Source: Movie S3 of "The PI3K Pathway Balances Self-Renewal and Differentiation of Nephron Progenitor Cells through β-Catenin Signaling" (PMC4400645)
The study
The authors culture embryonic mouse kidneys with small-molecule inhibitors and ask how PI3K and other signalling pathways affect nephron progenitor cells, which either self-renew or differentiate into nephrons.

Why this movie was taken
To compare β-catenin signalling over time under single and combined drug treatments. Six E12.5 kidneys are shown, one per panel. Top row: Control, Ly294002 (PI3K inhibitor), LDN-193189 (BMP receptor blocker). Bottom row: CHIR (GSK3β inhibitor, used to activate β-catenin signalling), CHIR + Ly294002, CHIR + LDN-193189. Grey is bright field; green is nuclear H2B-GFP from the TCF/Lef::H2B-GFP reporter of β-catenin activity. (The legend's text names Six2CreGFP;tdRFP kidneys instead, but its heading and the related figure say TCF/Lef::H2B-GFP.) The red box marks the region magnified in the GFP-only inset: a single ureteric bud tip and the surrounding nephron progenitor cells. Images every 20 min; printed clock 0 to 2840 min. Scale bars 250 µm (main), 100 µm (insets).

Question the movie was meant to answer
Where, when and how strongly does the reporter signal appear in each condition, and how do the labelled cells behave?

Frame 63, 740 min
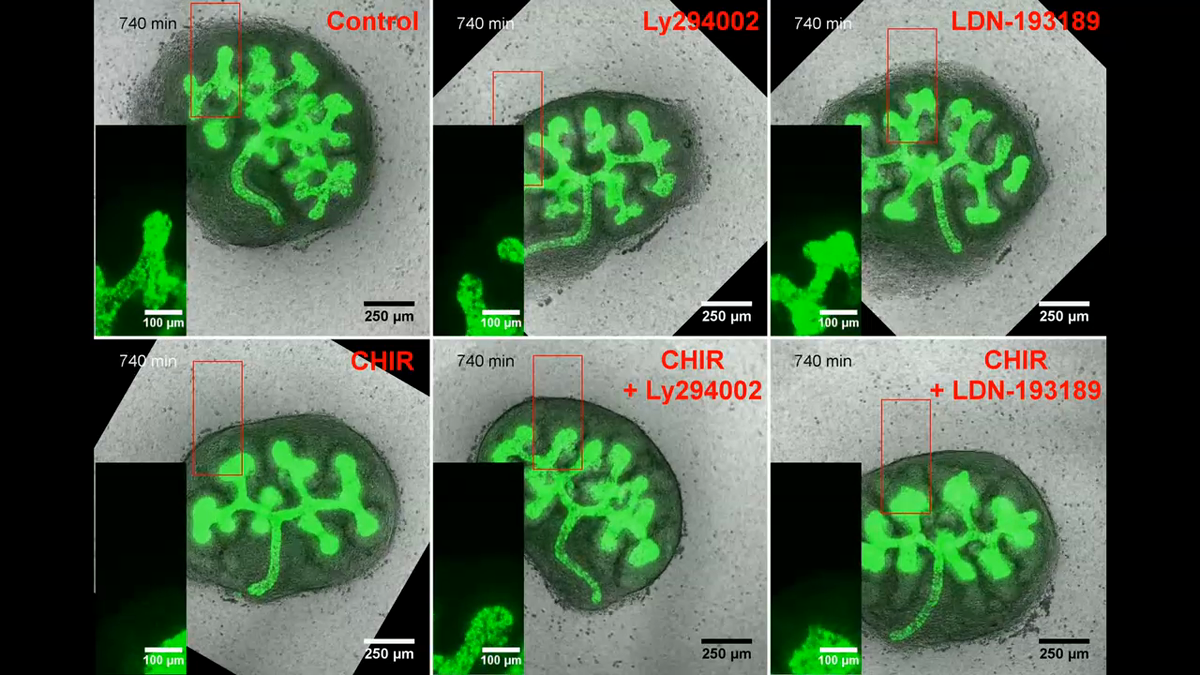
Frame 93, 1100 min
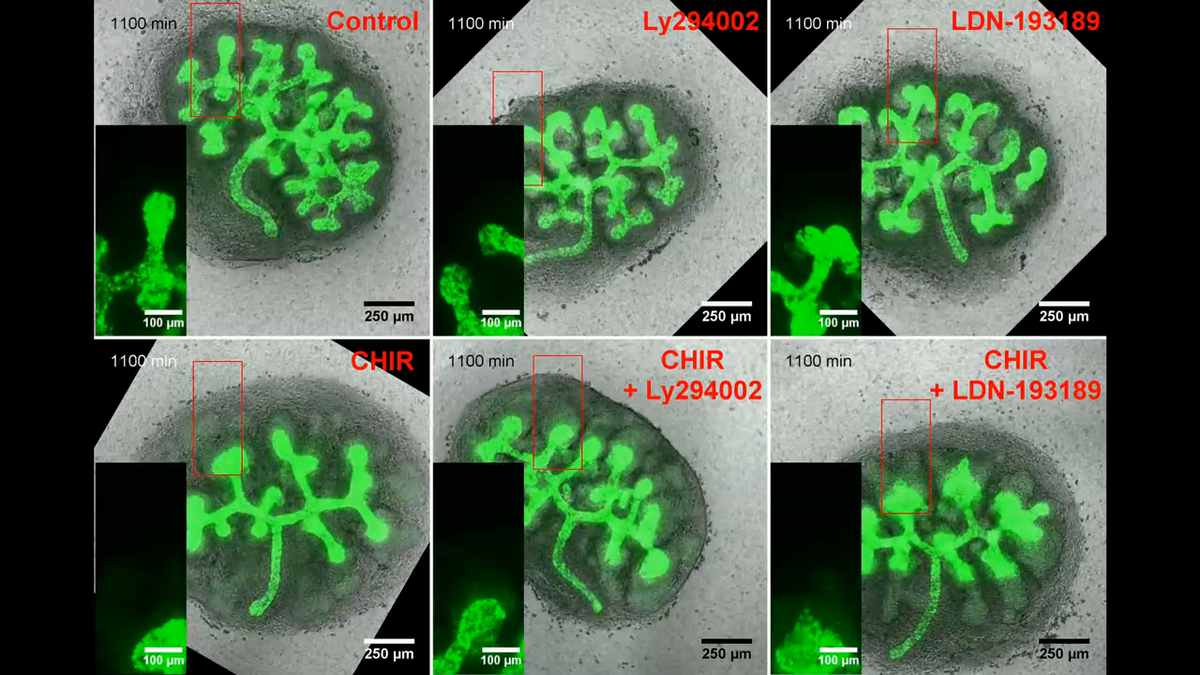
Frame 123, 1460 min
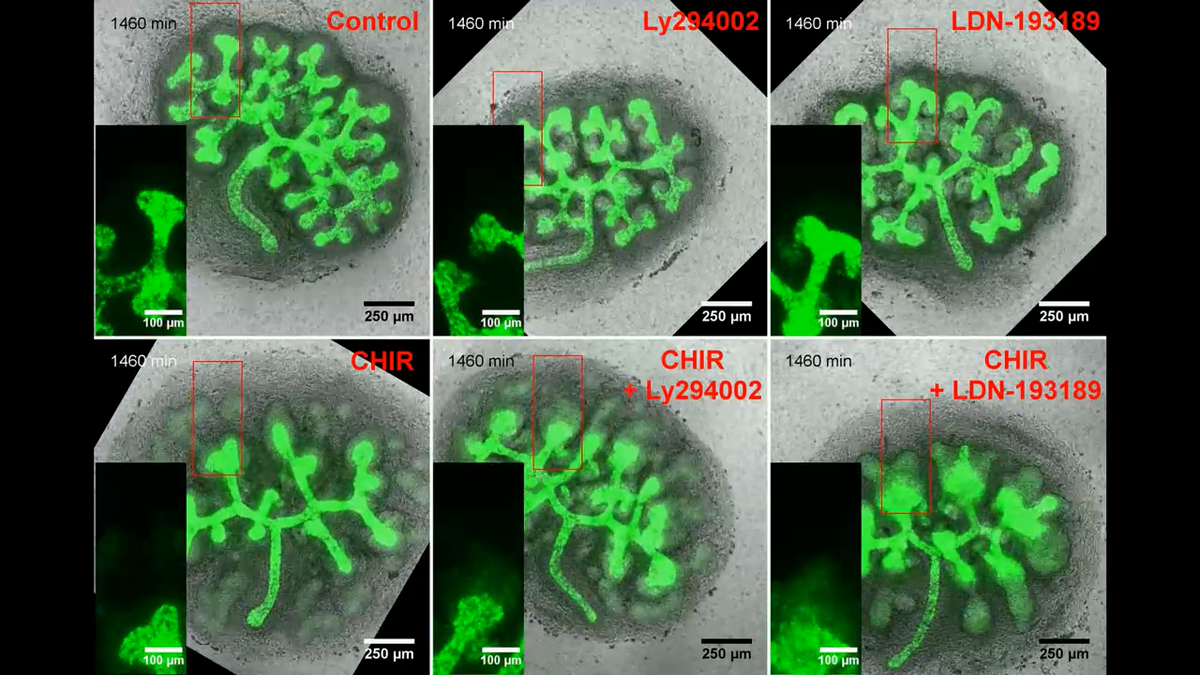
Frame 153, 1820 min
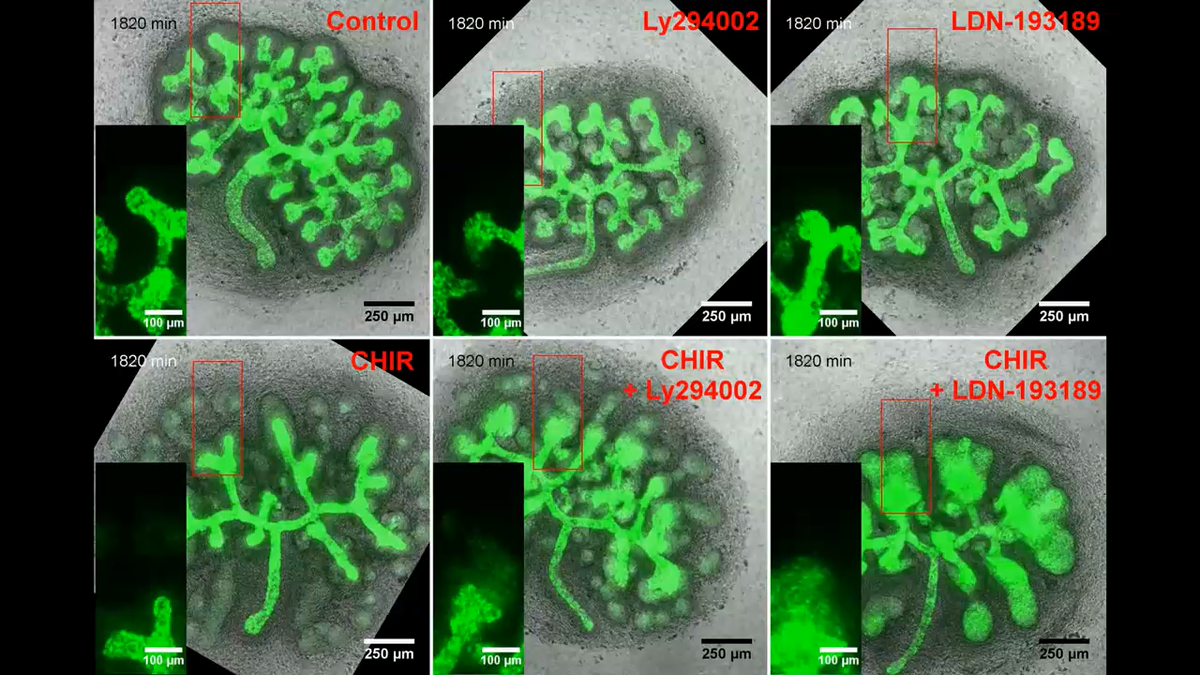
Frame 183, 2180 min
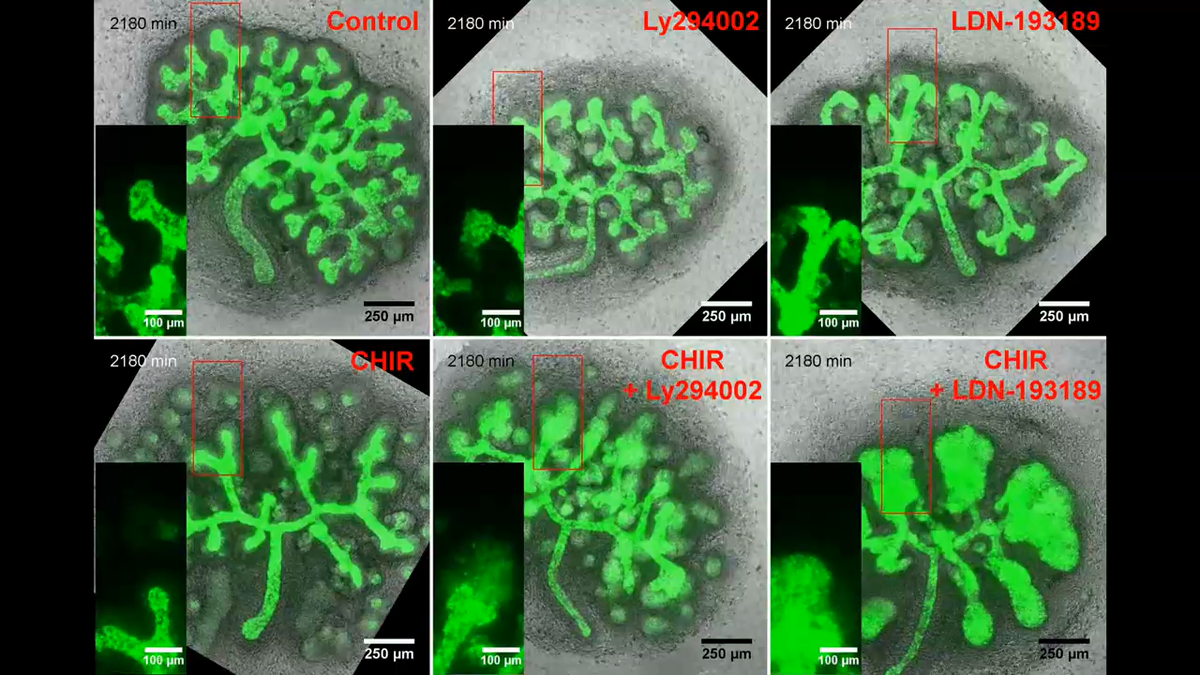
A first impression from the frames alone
With CHIR alone, condensation precedes detectable TCF/Lef output by many hours. Frames: pale bodies are faintly visible around 740 min, obvious by 1100 min, and sharpen into compact, outlined, round bodies by about 1620-1820 min. Most stay almost unlabelled until about 2000 min, when discrete labelled foci brighten. Knowledge: GSK3β inhibition should stabilise β-catenin within hours, and CHIR + LDN-193189 aggregates label from about 1340 min, so reporter maturation alone is unlikely to explain the lag. Inference: CHIR may first drive aggregation through cadherin adhesion, other GSK3 targets or sub-threshold β-catenin. TCF/Lef output may then require a later licence, such as compaction or loss of BMP or PI3K input.

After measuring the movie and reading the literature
Kidney cell clumps brighten hours after forming
In the one kidney given CHIR alone, 8 of 9 hand-picked cell clumps turned bright with a Wnt-pathway reporter only hours after they had compacted; because the paper's own staining shows a pathway target (LEF1) strongly on in CHIR-treated progenitors by 24 hours, a slow or insensitive reporter is a likelier reason than clumping without pathway output, though nobody has measured both in the same clumps.

CHIR blocks GSK3 and should raise beta-catenin in nephron progenitors. The first reader saw clumps form in the CHIR-only kidney long before they glowed, and suggested that clumping begins without TCF/Lef output. The test that would decide this, a TCF/Lef target measured in the clumps at first compaction, is missing from the paper and cannot be run here.

The order of events is real, within one kidney. In 8 of 9 hand-picked bodies, compaction preceded bright reporter signal by 455-1055 min (median about 660); other thresholds give 263-983 or 288-911 min, always in the same direction. The ninth never brightened, but scarcely compacted either, so it decides nothing. Repeated frames cannot create such lags.

'Almost unlabelled' is too strong for the one body that can be measured in the GFP-only inset. It reads about 27-32 at 1330-1620 min against 8-10 in the adjacent gap, then climbs to 169. Part of that track ran along the inset edge, and autofluorescence is not excluded, but the kymograph and maps agree. The bright phase starts as an off-centre focus inside the dim body.

The source paper gives the strongest evidence on cause. Figure S4A shows strong LEF1 in CHIR-medium progenitors at 24 h, against near black in control and Ly294002, when the movie's bodies are still dim. This is near the reader's own refutation criterion, but later than first compaction, beside the bud and not in discrete clumps. Lef1, Axin2 and Wnt4 transcripts are raised at 48 h.

Other work agrees. The same group, with the same reporter, describes low GFP in pre-epithelial cells, takes aggregation as time zero and finds later polarised signal; ICG001 blocks CHIR effects. In isolated progenitors, beta-catenin unable to bind TCF/Lef fails to cause aggregation, and removing adhesion does not stop induction. Induction genes respond within 3 h in high CHIR. Those cells are older and the dose is higher.

My inference, about 70%, is that the lag mostly reflects reporter sensitivity and accumulation plus the ordinary dim-to-bright course of a nascent nephron. Clumping with no TCF/Lef output is unlikely (about 8%). A later step that raises output is possible (about 18%), since LDN or Ly294002 brings labelling forward (text; by eye). What is left as new is the lag itself in CHIR ectopic bodies, in one kidney. LEF1 or Axin2 with GFP in the same bodies at 12-22 h would settle it.

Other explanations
1. Aggregation first through adhesion or other GSK3 targets, with no TCF/Lef output (first reader): about 8%. For: cadherins and alpha-catenin are needed for aggregation (PMC11463967); no measurement of output at first compaction. Against: stabilised beta-catenin that cannot bind TCF/Lef does not aggregate cells; ICG001, which blocks the TCF-CBP step, blocks CHIR effects in the authors' cultures, though that scores later ectopic nephrons and not the aggregation step; LEF1 is high at 24 h.
2. A later step (compaction, loss of BMP or PI3K input, nephron patterning) raises output from low to high: about 18%. For: inhibitors bring labelling forward (paper text; by eye); onset differs between bodies (1797-2301 min) and starts focally. Against a compaction licence: removing cadherins or alpha-catenin abolished aggregation without changing induction, but in purified E16.5 cells at 5 uM CHIR. It can coexist with the main reading.
3. Optical change (packing, focus): about 4%. Against: roughly five-fold rise in the inset body, in a discrete focus inside a dim body. For: focus drift was not measured.
4. The dim plateau is autofluorescence: not excluded, since there is no reporter-negative CHIR kidney. It would restore 'almost unlabelled' but leave the LEF1 evidence standing.

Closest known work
Nearest: PMC4337611 (passages opened). Same authors, reporter and drug. Same: low GFP in pre-epithelial cells, aggregation as time 0, polarised GFP gradient later, CHIR ectopic peripheral nephrons from Six2 cells, ICG001 block. Differs / left as new: the passages read give no compaction-to-bright-label lag for CHIR ectopic bodies (here 455-1055 min in 8 bodies); its figures and videos were not viewed.
PMC11463967 (opened): CHIR aggregation needs cadherins, alpha-catenin and TCF-binding beta-catenin; induction does not need aggregation. Differs: purified E16.5 cells in culture.
PMC11463962 (opened): in high CHIR (5 uM) induction genes, Lef1 among those assayed, respond within 3 h; in kidney Lef1+/Jag1+ cells then aggregate.
PMC7924951 (opened): low and high CHIR differ in TCF/LEF engagement.
PMC3017038 (opened): the reporter's origin; E14.5 kidney expression restricted to collecting ducts.
PMC11416353 (opened): E12.5 kidneys after three days of CHIR; no early time course in the passages read.

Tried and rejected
Automatic body detection also picked bud, frame and text, so tracks are hand-placed. Comparing dim CHIR bodies with control cap failed because glare from the saturated bud dominates. Area-above-threshold counts in insets were not used because the bud moves into the field. Inset readings before about 1100 min were discarded because the tracker was frozen there. Lag was not measured in CHIR + LDN or CHIR + Ly294002, so the contrast with them is by eye. LEF1 was not quantified; Fig S4A was judged by eye.

